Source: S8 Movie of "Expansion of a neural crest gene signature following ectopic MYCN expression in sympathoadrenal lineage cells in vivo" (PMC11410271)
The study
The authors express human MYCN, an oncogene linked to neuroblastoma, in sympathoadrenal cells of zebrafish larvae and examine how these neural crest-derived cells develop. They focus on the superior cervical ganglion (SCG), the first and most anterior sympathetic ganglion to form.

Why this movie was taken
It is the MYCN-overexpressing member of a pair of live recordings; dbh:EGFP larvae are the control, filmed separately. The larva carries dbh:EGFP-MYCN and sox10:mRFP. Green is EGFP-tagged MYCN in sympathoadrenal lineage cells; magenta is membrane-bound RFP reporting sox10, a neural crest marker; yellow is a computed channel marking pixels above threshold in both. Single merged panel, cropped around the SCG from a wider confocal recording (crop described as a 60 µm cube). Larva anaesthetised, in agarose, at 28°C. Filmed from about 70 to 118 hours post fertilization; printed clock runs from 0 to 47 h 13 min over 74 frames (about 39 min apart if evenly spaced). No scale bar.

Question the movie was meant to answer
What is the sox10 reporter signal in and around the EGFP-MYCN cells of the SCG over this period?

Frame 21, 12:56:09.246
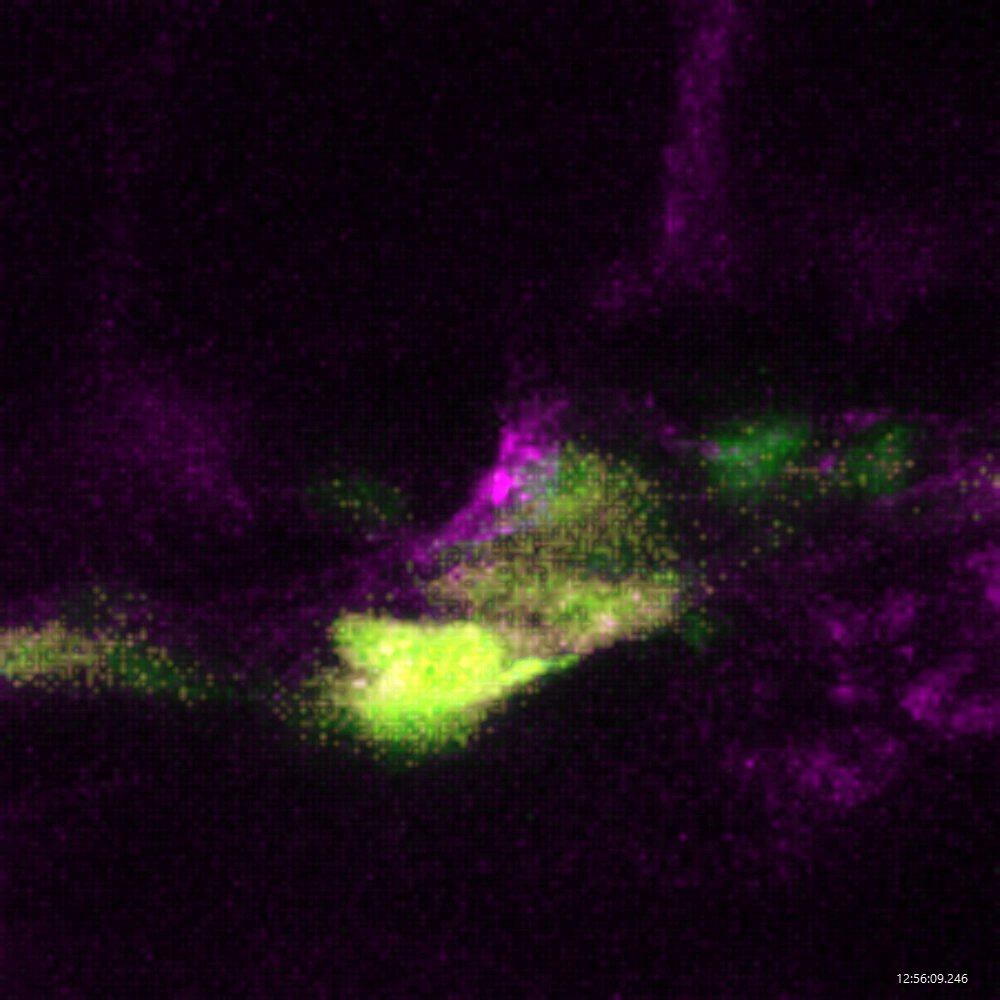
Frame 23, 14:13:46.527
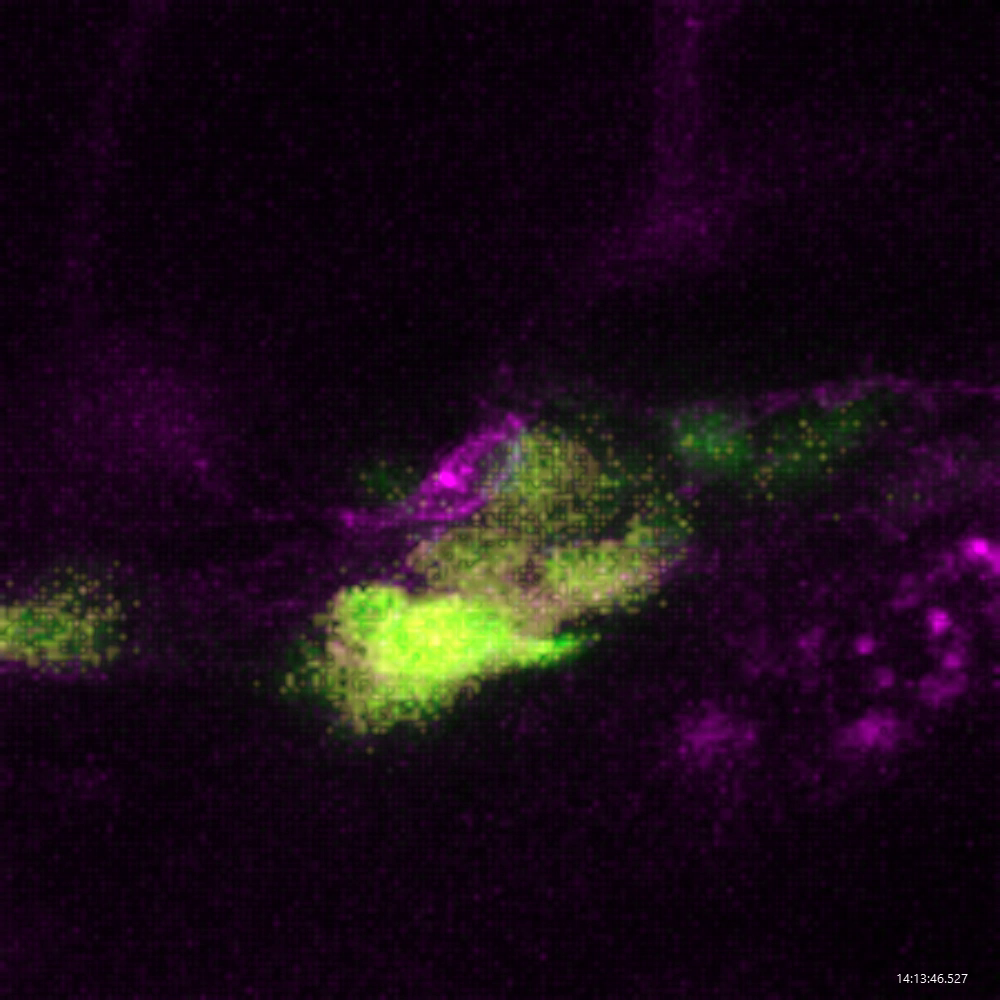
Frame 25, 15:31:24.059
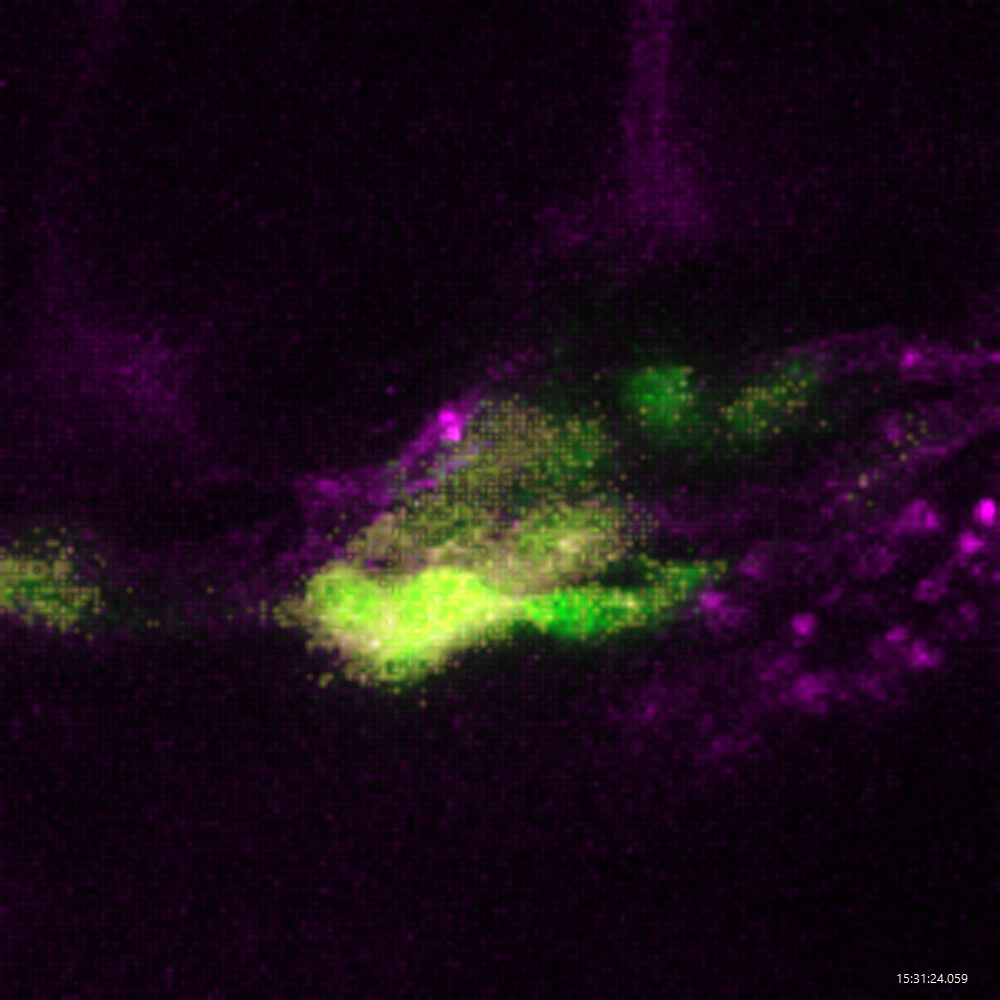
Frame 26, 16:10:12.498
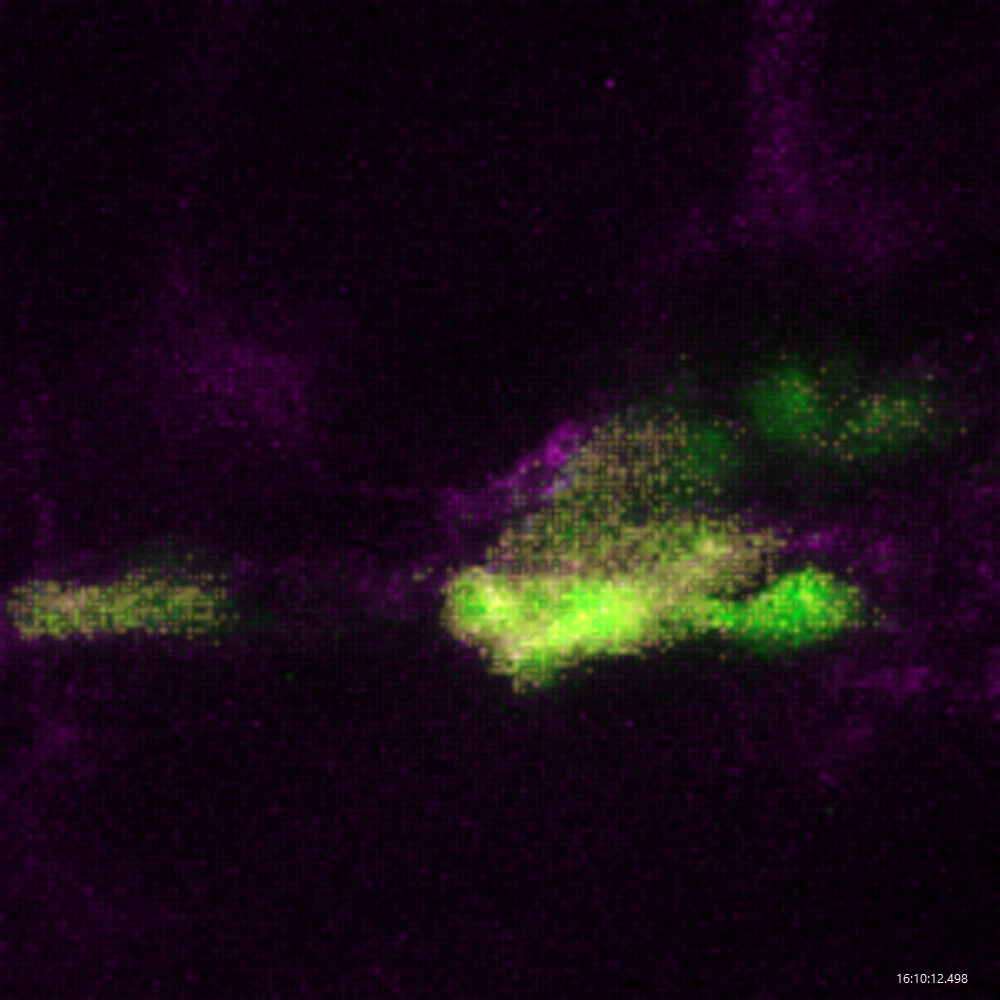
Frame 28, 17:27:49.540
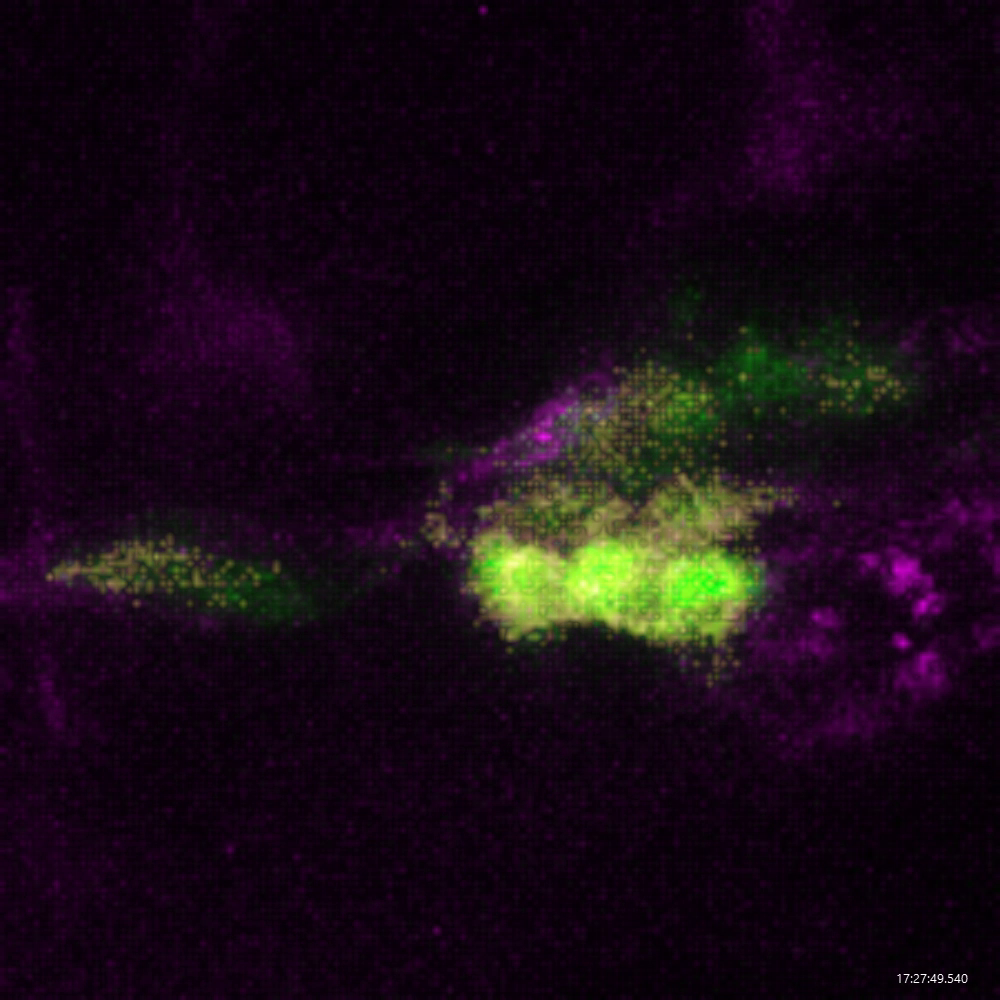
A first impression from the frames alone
Late-joining EGFP cells with little mRFP may dilute the ganglion's overlap. Seen: at frames 21-26 the far EGFP-positive cell and the adjacent faint group are separate from the ganglion and carry little mRFP. Over frames 28-38 the gap closes, and EGFP with sparse overlap becomes continuous with the ganglion's branch-side part. That part stays overlap-poor afterwards. My notes stopped following these cells after frame 23. Inference: part of the fall in overlap while EGFP area holds could be a change in composition, with reporter-poor cells added, rather than sox10 loss within each cell. Pooling pixels of equal EGFP does not exclude this. The original core also becomes speckled, so dilution cannot be the whole explanation, and approach in projection could mimic joining.

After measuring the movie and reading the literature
One reporter-poor cell joins the ganglion late
In this one fish, one of two outlying green MYCN cells with very little red neural-crest reporter merges lastingly with the ganglion in the flat image at about 86 to 88 hours of age, lowering its red-green overlap slightly, while most of the longer decline occurs without these cells.

What could not be tested comes first. There is no z-stack, so contact is known only in projection, and only one MYCN larva was filmed with usable reporter signal.

At the start the ganglion is a strip of EGFP-MYCN cells full of sox10 reporter. Past a reporter-bright nerve branch lie two tracked EGFP positions. The first reader proposed that such cells carry little reporter, close up around frames 28-38 and dilute the ganglion's overlap.

This holds for one of the two. The nearer, F1, is divided from the branch-side cell by a clear dip until frame 26, and from frame 27 to 37 is one object with it at every threshold in 11 of 11 frames. At matched EGFP it shows less overlap in 22 of 22 frames, for example 6% against 54% at frame 28. At frames 10-11 it is bright yet without reporter, so dimness is not the reason. The further, F2, joins at every threshold only at frames 28-30 and then loosens. Its reporter is low but variable, and ties the branch-side cell at frame 26.

The dilution is real but small. Overlap of the connected ganglion falls from 80% to 64% over frames 26-31, and to 77% without both far cells; removing F1 alone gives 73%. Over frames 21-37 it falls from 87% to 57%, or 65% without them. So roughly a fifth to a third is membership, depending on threshold. If all green in the crop is counted from the start, composition gives 2 of 10 points.

Most loss is in place, and in the branch-side cells it begins before contact: mRFP drops from 52 to 19 over frames 21-26 with EGFP steady. This is not clearly sox10 biology. A neighbouring labelled nerve drops to 0.66 of its signal over frames 21-37, like the core at 0.73; core coloc does not change over those frames.

Gathering is probably ordinary. Control cells also seem to draw together (by eye, one movie), and chick sympathetic ganglia re-aggregate live.

The paper shows the overall decline in Fig 3 and mixed sox10 status in Fig 2H and S2 Fig, but in the text read does not describe joining. What remains new is one reporter-poor cell merging in projection, and a caution for overlap measured on connected objects. The z-stack, or photoconverting F1 before frame 26, would decide it.

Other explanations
1. Projection overlap without contact (0.4). For: rendered views, no z; the EGFP mass changes from horizontal to tall (vertical spread 24 to 35 px); F2 separates again. Against: F1 closes in one or two frames and stays joined 11 of 11 frames.
2. Far cells only look reporter-poor through depth or dimness (0.1). For: coloc needs both channels over threshold; mRFP overlay from the nerve inflates the branch-side comparison. Against: F1 lower in 22 of 22 matched frames; at frames 10-11 it is bright with no mRFP. That depth weakens green at least as much as red is established optics, not measured here.
3. In-place signal loss explains the longer fall (0.75 as the main part; compatible with some dilution). For: 87% to 65% without far cells; branch-side loss before joining; composition 2 of 10 points if the whole crop is counted. Against as sole cause: frame 26-31 loses 16 points with far cells and 3 without.
4. The in-place loss is bleaching, depth or focus rather than sox10 biology (about 0.5 for much of it). For: a neighbouring sox10 nerve drops 39.5 to 26.2 over frames 21-37 (x0.66), matching the core (x0.73); summed EGFP also falls 19%. Against: branch-side mRFP falls more (x0.25), but a bright nerve branch overlying it fades too, so this is not decisive.
5. Track swaps, chiefly F2 at frames 16-17 (0.3 for F2; low for F1 after frame 20).

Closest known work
Nearest: PMC11410271 (source, opened). Same larva and reporter; gives the transient signal and mixed sox10 status in fixed fish. Left as new: one tracked reporter-poor cell merging in projection, and the size of its effect on overlap.
PMC4586040 (opened, passages): chick time-lapse; primary sympathetic ganglia loosen, move as a group toward the spinal nerve and re-aggregate. Same kind of gathering; no sox10 reporter, no MYCN, other animal.
PMC6477091 (opened, passages): mouse ALK-F1174L embryos; changed proportions of neural crest cells and sympathetic neuroblasts at two stages. Same idea of composition; no live joining in passages read.
PMC5093987 (opened, passages): zebrafish review; cervical neurons appear at 2 dpf, trunk ones days later; no joining in passages read.
Abstracts only: PMC7299536, PMC3170370. Five searches found no report of the joining, which is not proof of absence.

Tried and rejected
Two cells joining: rejected, F2 is not lastingly joined and ties the branch-side cell at frame 26. Whole-crop composition as evidence for dilution: rejected, 2 of 10 points. Core overlap loss over frames 21-37: not seen in the region measure (63% both). Off-EGFP null patches: 5-95% about -6 to 17 mRFP units at frame 21, -8 to 13 at 37, because labelled tissue is included, so far-cell mRFP cannot be called above zero. Nerve as bleaching reference: one structure, itself possibly changing depth. Compaction numbers in S3: horizontal spread falls 56 to 39 px by frame 34 but returns to 55 at frame 38 as the crop shifts, so control gathering rests on the images, not that number. F1 tracking after frame 37: not possible. At frame 33 F1 had no separate peak, so its removal test fails there.

